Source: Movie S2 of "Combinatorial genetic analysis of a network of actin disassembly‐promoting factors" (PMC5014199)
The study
The authors delete, singly and in combination, budding yeast genes for proteins thought to help cofilin (Cof1) take actin filaments apart, and examine growth, actin organization and endocytosis. Yeast filamentous actin forms cortical patches (endocytic sites), cables (transport tracks) and cytokinetic rings.

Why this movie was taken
It is part of the comparison of cofilin localization between wild-type and deletion strains. It shows live Saccharomyces cerevisiae lacking AIP1 (aip1Δ), which encodes a cofilin cofactor. The single greyscale channel is Cof1-mRFP, cofilin with an internal mRFP tag, expressed from a low-copy plasmid in cells that also keep untagged Cof1; brightness reports where tagged cofilin is, and plasmid loss can make some cells dim. Log-phase cells were held on agarose in synthetic medium and imaged by spinning disc confocal (100x objective), one frame every 0.5 s; 393 frames would be about 196 s if none were dropped. Signal may fade through photobleaching. No clock or scale bar is given for the movie.

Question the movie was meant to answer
Where is Cof1-mRFP found in cells lacking Aip1, and how does its distribution change over time?

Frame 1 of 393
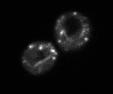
Two budding yeast cells lacking Aip1 are building and dismantling actin, and Cof1-mRFP marks where tagged cofilin sits in that cycle. At each endocytic site, Arp2/3-branched actin normally helps pull the membrane inward. Cofilin binds the ageing, ADP-rich filaments and severs them, and Aip1 helps finish their disassembly so that monomers return to the pool. Formins build the cables that carry secretory cargo toward the growth site. In wild-type yeast, cofilin is seen mainly on patches and hardly on cables; earlier work found that losing Aip1 lets it accumulate on cables too.

This frame already fits that shift. Cofilin is concentrated in several bright spots at or near the cortex of both cells, as expected for endocytic patches, and it also decorates a long, straight fibre crossing the lower cell, very probably a cable or cable bundle. That fibre runs toward a cluster of patches at the end nearest the neighbour, suggesting that this end is polarized, although no bud is evident. The upper cell has fainter streaks in its peripheral cytoplasm around a dark interior, probably the vacuole, which excludes cofilin. A diffuse cytoplasmic pool is also present. One frame cannot show whether the patches turn over or the cable persists; the following frames test that.

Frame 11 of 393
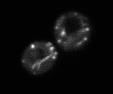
Over about 5 s, cofilin turns over at individual patches while the main cable in the lower cell persists. One bright patch on that cell's side loses cofilin steadily, shifts toward the patch-rich end and is no longer distinct. This would fit an internalized vesicle shedding its actin coat, although leaving the focal plane could look similar. Its neighbour stays bright, so sites are at different stages. In the upper cell, a patch steps inward from the cortex and then fades, while another gains cofilin on the flank. Patch disassembly therefore still proceeds without Aip1, though its rate needs a wild-type comparison.

The cable now has a clear fork at the end away from the patch cluster. A faint fibre already lay beside it, so a second cable probably joined the bundle or moved into focus, rather than a new branch growing. In the upper cell, cofilin-bearing fibres now lead inward from two flank patches, supporting cable decoration in both cells.

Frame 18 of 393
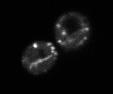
The cable array reorganizes within about 3.5 s without coming apart, while endocytic patches turn over beside it. In the lower cell the cofilin-decorated bundle swings to a shallower angle, its distal half moving toward the cell's middle. One arm of the fork now runs continuously into it through a bend, while the other dwindles to a stub. That supports separate cables sliding or bundling over a branching point. Motor-driven cargo probably pushes them about, though the fading arm may have left focus. Cofilin can therefore stay on a cable without dismantling it over this time.

Patches change faster. The one beside the cable's polar end stays bright at first, then loses nearly all its cofilin in about 1 to 1.5 s, consistent with rapid coat disassembly or departure from focus. A new focus separates beside another cluster patch, while the isolated side patch brightens and shifts toward the cluster. In the upper cell, two cortical patches facing the neighbour's side gain cofilin as the inner one dims.

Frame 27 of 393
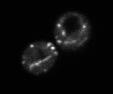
Cofilin keeps cycling through endocytic patches within seconds, while the lower cell's cable bundle is remodelled but stays coated. The isolated side patch, the brightest at first, loses nearly all its signal over about 2 s, consistent with actin-coat disassembly. A focus appears slightly farther from the cluster about 1 s later. That is fast for new assembly, so a patch entering focus, or the same one moving back in, is likelier. The small inner focus in the cluster fades while two neighbours gain cofilin, and dimmer sites strengthen away from the cluster, so endocytosis is not confined to the pole.

The stub I described as dwindling re-forms a clear second prong, then closes onto the bundle, leaving a brighter spot there. This favours filaments zippering together over severing.

In the upper cell, a flank patch moves inward off its fibre, probably as a freed vesicle. Beside the neighbour-facing patch, a focus brightens, then gives way to a short cofilin-bearing fibre below the vacuole, perhaps a cable it moved along.

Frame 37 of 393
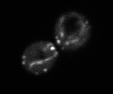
Patches continue to disassemble at different times along the cortex, while the lower cell's cable stays coated and now reaches the polar patches. The isolated side patch gives the clearest endocytic sequence so far. Its cofilin signal weakens for about 1.5 s at the cortex, then the dim focus lies further inward and is gone about a second later, as expected of a vesicle shedding its coat. In the cluster, one patch fades into a weak arc beside a bright, persistent neighbour, while sites at the opposite end and on the flank gain cofilin.

The gap between the cable's polar end and the dim cluster patch fills over about 3 s. Formin-driven assembly at that cortex could do this if cofilin then binds the new segment, but a cable bending into focus would look the same. The opposite end re-forms its hook, then shortens or tilts away.

In the upper cell, one flank patch fades gradually. The other vanishes within about 0.5 s, so leaving focus is plausible, and a cofilin-bearing streak then runs to the inner focus.

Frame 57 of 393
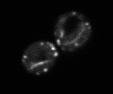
Patches keep assembling at separate cortical sites over these 10 s, while cofilin stays on cables whose visible paths change. In the lower cell, a patch on the flank away from the cable emerges from background and strengthens over roughly 6 s, slow enough for real assembly, with cofilin loading as filaments age. Another at the end opposite the pole brightens and then shifts slightly inward, as its neighbour weakens. The brightest polar patch and the flank patch below the cable both last throughout, so some sites hold cofilin for at least 10 s, unless successive or overlapping sites are unresolved.

The cable's polar link fades within about 2 to 3 s, while a bright patch builds up where it ended. Such quick loss makes bending through focus likelier than the formin growth I suggested, though local severing remains possible.

In the upper cell, a small focus just below the vacuole dims within about 2 s, whereas the inner focus beside the vacuole keeps its cofilin and stretches into a short bar, so it is probably part of a cable rather than a single endocytic coat. A thin cofilin-coated cable becomes traceable around the vacuole, from the neighbour-facing end to the far flank. It was partly visible earlier, so it probably settled into focus.

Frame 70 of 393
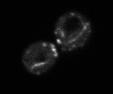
Several endocytic sites reach the end of their actin cycle within these 6.5 s, while the cables outlast them and keep shifting. In the lower cell, the long-lived patch beside the cable stays bright for about 1 s, dims, steps inward and is lost near a dimmer neighbour that briefly brightens. Even this persistent site is therefore cleared without Aip1, probably by residual cofilin-driven disassembly. The patch at the end opposite the pole also spreads and fades over about 3 s. The patch on the far flank instead gains cofilin for several seconds, drops abruptly, then returns dimmer and closer to the pole; a freed vesicle bobbing through focus fits better than new assembly.

In the upper cell, a flank patch peaks and fades within about 3 s. The vacuole-flanking cable straightens, and a cofilin focus builds at its far end as the adjacent cortical patch dims. This could be an internalized patch meeting the cable, or cables overlapping there. Continued cable coating argues that cofilin binding alone does not promptly dismantle these bundles.

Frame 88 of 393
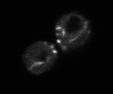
Endocytic activity is increasingly concentrated where the two cells face each other. In the upper cell, a patch on that side is little more than background for about 6 s, then brightens within about 1.5 s and stretches into a bar pointing inward. An internalizing coat beside a second site could explain this, though entry into focus may account for the speed. Meanwhile, two peripheral patches elsewhere, one in each cell, fade. Opposed clusters would suit a recently divided mother-daughter pair, with endocytosis retained at the division site or starting at neighbouring bud sites.

The lower cell's polar cluster resolves into two strong patches, then one dims over about 3 s while its neighbour stays bright, so adjacent sites turn over independently. The upper cell's bright neighbour-facing patch lasts all 9 s, perhaps through successive sites.

The cable's polar link reappears within about 1.5 s, persists for several seconds, then weakens as the bundle bends. This reversibility favours movement through focus over repeated severing and regrowth; cofilin still coats cables in both cells.

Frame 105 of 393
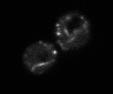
Endocytic sites facing the neighbour hand over from one to another, and one gives a clear internalization sequence. In the upper cell, the inward-pointing bar rounds into a single patch that holds near the cortex for about 3 s. It then moves inward over about 4 s, dims beside the inner streak and is lost, while another site gains cofilin at the cortex behind it. This supports a vesicle shedding its coat, perhaps along a cable. The middle patch loads cofilin gradually over the whole 8.5 s, as expected of filament ageing. The long-lived patch below it loses most of its signal within about 4 s, leaving a weak cortical streak. Two fainter sites strengthen on the far cortex.

The inner streak outlasts these patches, then lengthens and tilts, so it is more likely a cable than an internalizing coat. The vacuole-flanking cable blurs and separates into segments, through bending, unbundling or possibly severing. The lower cell's cable regains its polar link beside a still-bright patch, again favouring movement through focus.

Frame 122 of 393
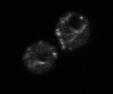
Cables in the upper cell reconnect into one network while a new row of endocytic sites forms facing the neighbour. Within about 1.5 s the inner streak swings toward the separated segments below the vacuole and meets them at a bright junction. The junction then stretches along the cable and dims as a continuous arc settles around the vacuole. Such quick rejoining makes severing an unlikely cause of the gap I noted, and favours cables bending and overlapping. A lower strand splays into finer fibres, then re-bundles, still coated.

The outermost patch of the neighbour-facing group moves inward, flickers and is lost within about 7 s, as another appears beside the long-lived patch. Further along that cortex, several sites gain cofilin over roughly 5 s, consistent with assembly and filament ageing.

In the lower cell, the polar patch finally weakens. The cable's polar link fades and its hooked end blurs into a diffuse loop, leaving a short, flatter bright segment. Tilting out of focus probably explains this, though disassembly from the ends is possible.

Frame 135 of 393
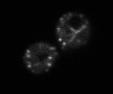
The lower cell's cable, the most persistent structure so far, drops out of view while endocytic sites flourish around it. It first lengthens again within 2 s, spanning flank to flank with a beaded look, which argues against the end disassembly I allowed for. Within about the next second it breaks into a faint strand and a focus, and then only a weak streak remains. The patches on both flanks and at the pole keep their places and most of their brightness through that second, so the cell as a whole did not slip out of focus. The cable itself probably swung out of the plane, although unbundling or cofilin severing would look the same. Over the following seconds, bright patches mark both former cable ends.

Polar patches also hand over: the long-lived patch gains a partner, both dim, and a bright focus then lies further inward, probably an internalized vesicle still carrying its coat.

In the upper cell, the long-lived neighbour-facing patch finally steps inward and is gone about 1 s later. A nearby site brightens, elongates and resolves into two. Cofilin-coated cables there sharpen into a three-armed junction, so cable decoration itself persists.

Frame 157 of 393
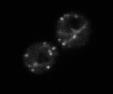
Without Aip1, cofilin-coated cables keep reshaping as cortical sites continue to internalize. In the upper cell, the lower arm of the three-armed network extends over about 5 s to meet a neighbour-facing patch, linking it to the far side of the vacuole. Growth from that cortex is possible, but alignment or entry into focus seems likelier. A bright cofilin focus then appears on this arm near the junction and strengthens over about 3.5 s without clear travel. It may be an internalized coat held against the cable, or filaments overlapping there. Nearby, one cortical patch dims as its neighbour regains cofilin.

In the lower cell, an elongated polar signal resolves into two patches. One then appears inward and moves beside another inner focus, probably as vesicles leave the cortex. A flank patch brightens within 2 s, then fades into small remnants, and a bright far-end site also dims. By contrast, the patch at the other former cable end stays for all 11 s and gains roughly half as much cofilin again, so sites in one cell differ widely in how long they hold a coat. A faint cable persists beneath the vacuole, so its earlier dimming was not complete disassembly.

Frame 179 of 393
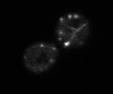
The two cells now diverge: the lower cell clears most of its endocytic coats faster than it replaces them, while the upper cell accumulates cofilin at cortical sites. In the lower cell, a flank patch steps inward beside a faint cable, dims, and is lost about 5 s later. The paired inner polar foci become one, which sits at the end of a cofilin-coated fibre, drifts inward and back toward the cortical patch, then vanishes within about 2 s. This suggests a cable-associated vesicle shedding its coat. One upper-flank patch runs the other way, loading cofilin over about 5 s and staying bright, but by the end it is accompanied only by a few weak sites. A lull in initiation or a shift in focus could explain that; general photobleaching could not, since the neighbour brightens.

In the upper cell, a far-cortex site strengthens over roughly 10 s, consistent with assembly. The cable focus dims in place while the cable persists, favouring a docked coat over a fixed overlap. Meanwhile the neighbour-facing patch elongates and then condenses into the brightest site, probably several sites merging or overlapping.

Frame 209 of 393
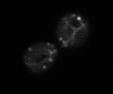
Endocytic activity shifts within the upper cell: its neighbour-facing cluster is dismantled while a far-cortex site takes over as the strongest cofilin focus. Within about 2.5 s the brightest site splits into two foci, supporting overlapping coats rather than one giant patch. They dim over about 5 s into a rod aligned with the cable's lower arm, then weak remnants. Coats may be shedding along the cable, but the rod could partly be the cable itself, exposed as they clear. Two other flank patches also fade. On the far cortex, two patches close on each other within about 1 s, look like one bar for about 6 s, then part. One of them gains about half as much cofilin again in the next 2 s, shifts slightly inward and still keeps its coat, fitting a late endocytic patch, while its partner fades. Such independent fates show that the bar was two neighbouring coats.

The three-armed cable network outlasts all this turnover; its lower arm repeatedly separates into two strands, as bundled cables would.

In the lower cell, the lull eases. A flank site loses its cofilin within about 1.5 s, and a bright one appears at almost the same place about 4 s later, too abruptly to exclude focus, while others emerge. Coated fibres reappear at the pole and beneath the vacuole.

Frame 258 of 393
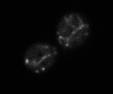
Without Aip1, the lower cell loses its long cofilin-coated cable from view and regains one, while endocytosis shifts toward the end opposite its pole. A beaded row near the pole gives way to a smooth cable down to the lower flank, then to short segments and splayed strands. Within about 4 s a continuous coated cable again reaches toward the pole, and it brightens over the next 4 s. Severing and formin regrowth are possible, since yeast cables elongate at roughly 0.3 to 1 µm/s in other work [PMC4480850], but unbundling and bending through focus seem likelier, because the whole span returns already coated.

The far-end site loads cofilin over about 12 s to become the brightest patch, consistent with assembly and filament ageing. The upper-flank patch wanders inward and flickers, brightens again, then swings back to the cortex and vanishes within about 2 s. A mobile vesicle passing through focus fits that better than steady uncoating.

In the upper cell, the persistent far-cortex patch dims over about 16 s, so it too is cleared, exposing a cable strand. Cofilin instead builds up where the cables meet the far flank, reaching about 1.6 times its earlier signal over some 18 s before falling back within 3 s; converging cables or a docked coat would both fit. The cable's lower arm straightens toward the neighbour-facing patches, which separate into two.

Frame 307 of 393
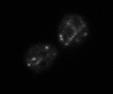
Cofilin-bearing coats are clearing from much of the lower cell's cortex, while new foci form beside its cable. The far-end site stays bright for about 8 s, then is lost over roughly 8 s, and a new site gains cofilin close by on the same cortex. Both lower-flank patches also go, one after sliding along the cortex toward the far end. As it disappears, a bright focus builds at the adjacent cable end, holds for about 6 s and fades. A second focus then appears further inward, just off the cable, while the first is still faintly visible, and reaches full brightness in about 2 s. One vesicle handed along is possible, but their overlap makes two separate coats, or a vesicle entering focus, likelier. The upper-flank patch gains cofilin for about 12 s and holds it to the end, over 20 s in all, which could reflect slow disassembly without Aip1 but needs a wild-type comparison.

The cable's polar half fades within about 8 s, leaving a short coated segment, but a long cable reaches toward the pole again some 12 s later before shortening once more. That reversibility favours bending through focus.

In the upper cell, most patches rise and fade over 10 to 20 s, though one on the far flank lasts longer, while the lower cable arm persists. Its far portion blurs as a coated branch curving along the vacuole becomes clearer, again suggesting rearrangement within the network.

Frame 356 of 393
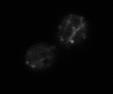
Both cells finish clearing several long-lived endocytic coats in these roughly 24 s, while the upper cell's cofilin-coated cables persist. In the lower cell, the inner focus dims beside the cable over about 7 s and blends into it, some 13 s after it appeared. The upper-flank patch, which had kept its coat for well over 20 s, clears within about 7 s, so even durable coats are dismantled without Aip1. A site close by then gains cofilin steadily over about 10 s but disappears within 0.5 s, so departure from focus is as likely as uncoating. Another faint site away from the cable brightens as it moves inward over about 3 s and is then lost, as expected of an internalized vesicle shedding its coat. New sites appear on the lower flank and far end, so initiation continues, though bleaching may contribute to the cell's general dimness.

The lower cell's cable reaches the polar patch for about 7 s; its polar link then fades and returns as a weak curved strand, while an inner segment stays faintly visible, again favouring movement through focus over irreversible severing.

In the upper cell, the paired neighbour-facing patches become one focus that lasts about 16 s before fading to a remnant, as a new site loads cofilin at the lower cable end. The cable straightens across to the far cortex, and its three arms sharpen again, still coated.

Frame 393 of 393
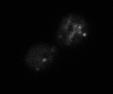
Endocytic coats keep internalizing beside cofilin-coated cables to the end of the recording. Over these 18.5 s in the upper cell, the patch at the lower cable end clears by about 10 s. A faint far-flank site, briefly joined to the network by a fibre, gains cofilin over about 6 s and stays bright. Another focus appears at the cortical end of a cable arm, then moves inward beside it over several seconds, probably a vesicle travelling along that cable. The network becomes more branched and stays coated.

In the lower cell, a lower-flank patch moves inward over about 6 s and brightens as a nearby flank patch fades. Further assembly, coats meeting or better focus could explain this. Two far-end patches draw together and are lost within about 3 s; the weak cable is no longer visible.

Without Aip1, then, cofilin occupies short-lived patches and persistent, flexible cables. Patch disassembly still works, but only a wild-type comparison can show whether it is slowed.

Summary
Yeast endocytic sites build branched actin that helps pull membrane inward. Cofilin loads onto the ageing filaments and severs them, while formin-built cables carry cargo. In these two aip1Δ cells, Cof1-mRFP marked both structures. Throughout the 196 s, patches gained cofilin, held it for seconds to tens of seconds, then faded, sometimes after moving inward, as expected of vesicles shedding their coats. Sites facing the neighbour handed over repeatedly, most clearly from about 35 to 67 s.

The lower cell's coated cable spanned the cell at 18 s and dropped from view within about a second near 63 s, while patches around it stayed in focus. Long cables were back by about 110 s, broke into segments, re-formed near 125 s, came and went again, and were not visible at the end. The upper cell's cables formed a continuous arc around the vacuole by 60 s and a three-armed network by 67 s, which rearranged but stayed coated to 196 s. Reversible losses favour bending, bundling and movement through focus over severing, though local severing and regrowth remain possible. Each cell's mean signal fell by more than half, so overall dimming probably includes photobleaching.

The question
In cells lacking Aip1, Cof1-mRFP sits on cortical patches, on cables and in a diffuse cytoplasmic pool. Frames 1 and 37 show the lower cell's cable, and frames 122, 209 and 393 the upper cell's network. Patch signal rises, moves and clears within seconds to tens of seconds, while cable signal persists longer and shifts with the cables.

The movie answers where cofilin is clearly for these two cells, taking the fibres as cables from their shape, but answers the dynamics only partly. One focal plane confuses disassembly with defocus, and bleaching limits late comparisons. The paper's wild-type movie (S1) shows Cof1-mRFP mainly as spots with no clearly traceable cables, and other work reports no detectable cofilin on normal cables [PMC2572843] and cofilin-decorated, hyper-stable cables without Aip1 [PMC10638096]. S1 is too compressed and fast-fading to exclude faint cables or to match patch lifetimes, so slowed turnover is not demonstrated here.

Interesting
First, patches concentrated where the cells face each other, though neither showed a bud (frames 37 and 122). This could mark a recent division site or early polarization. I am moderately sure of the clustering, less of its cause. Septin or Cdc42-GTP markers and longer imaging through bud emergence would test it.

Second, several cortical patches in both cells kept cofilin for more than 20 s (for example the lower cell's polar patch at about 41 to 64 s and its upper-flank patch at about 131 to 159 s), whereas many others cleared within seconds. They may be coats that disassemble slowly, successive sites at one place, or filament aggregates. The durations are fairly secure, the cause is not. Abp1 with an endocytic cargo dye, tracked in three dimensions in wild type and aip1Δ, would distinguish them.

Third, cables zippered, splayed and curved along the vacuole while staying coated (frames 122 and 209). In other work, filaments heavily decorated by cofilin alone do not sever, and Aip1 triggers their rapid severing [PMC10638096], so the missing Aip1 itself may explain the persistence. Tropomyosin is a weaker candidate, since yeast cofilin can turn over tropomyosin-bound filaments in vitro [PMC2572843]. The persistence is fairly secure, the mechanism a guess. Fast volumetric imaging with a cable marker and Latrunculin A would measure cable stability.

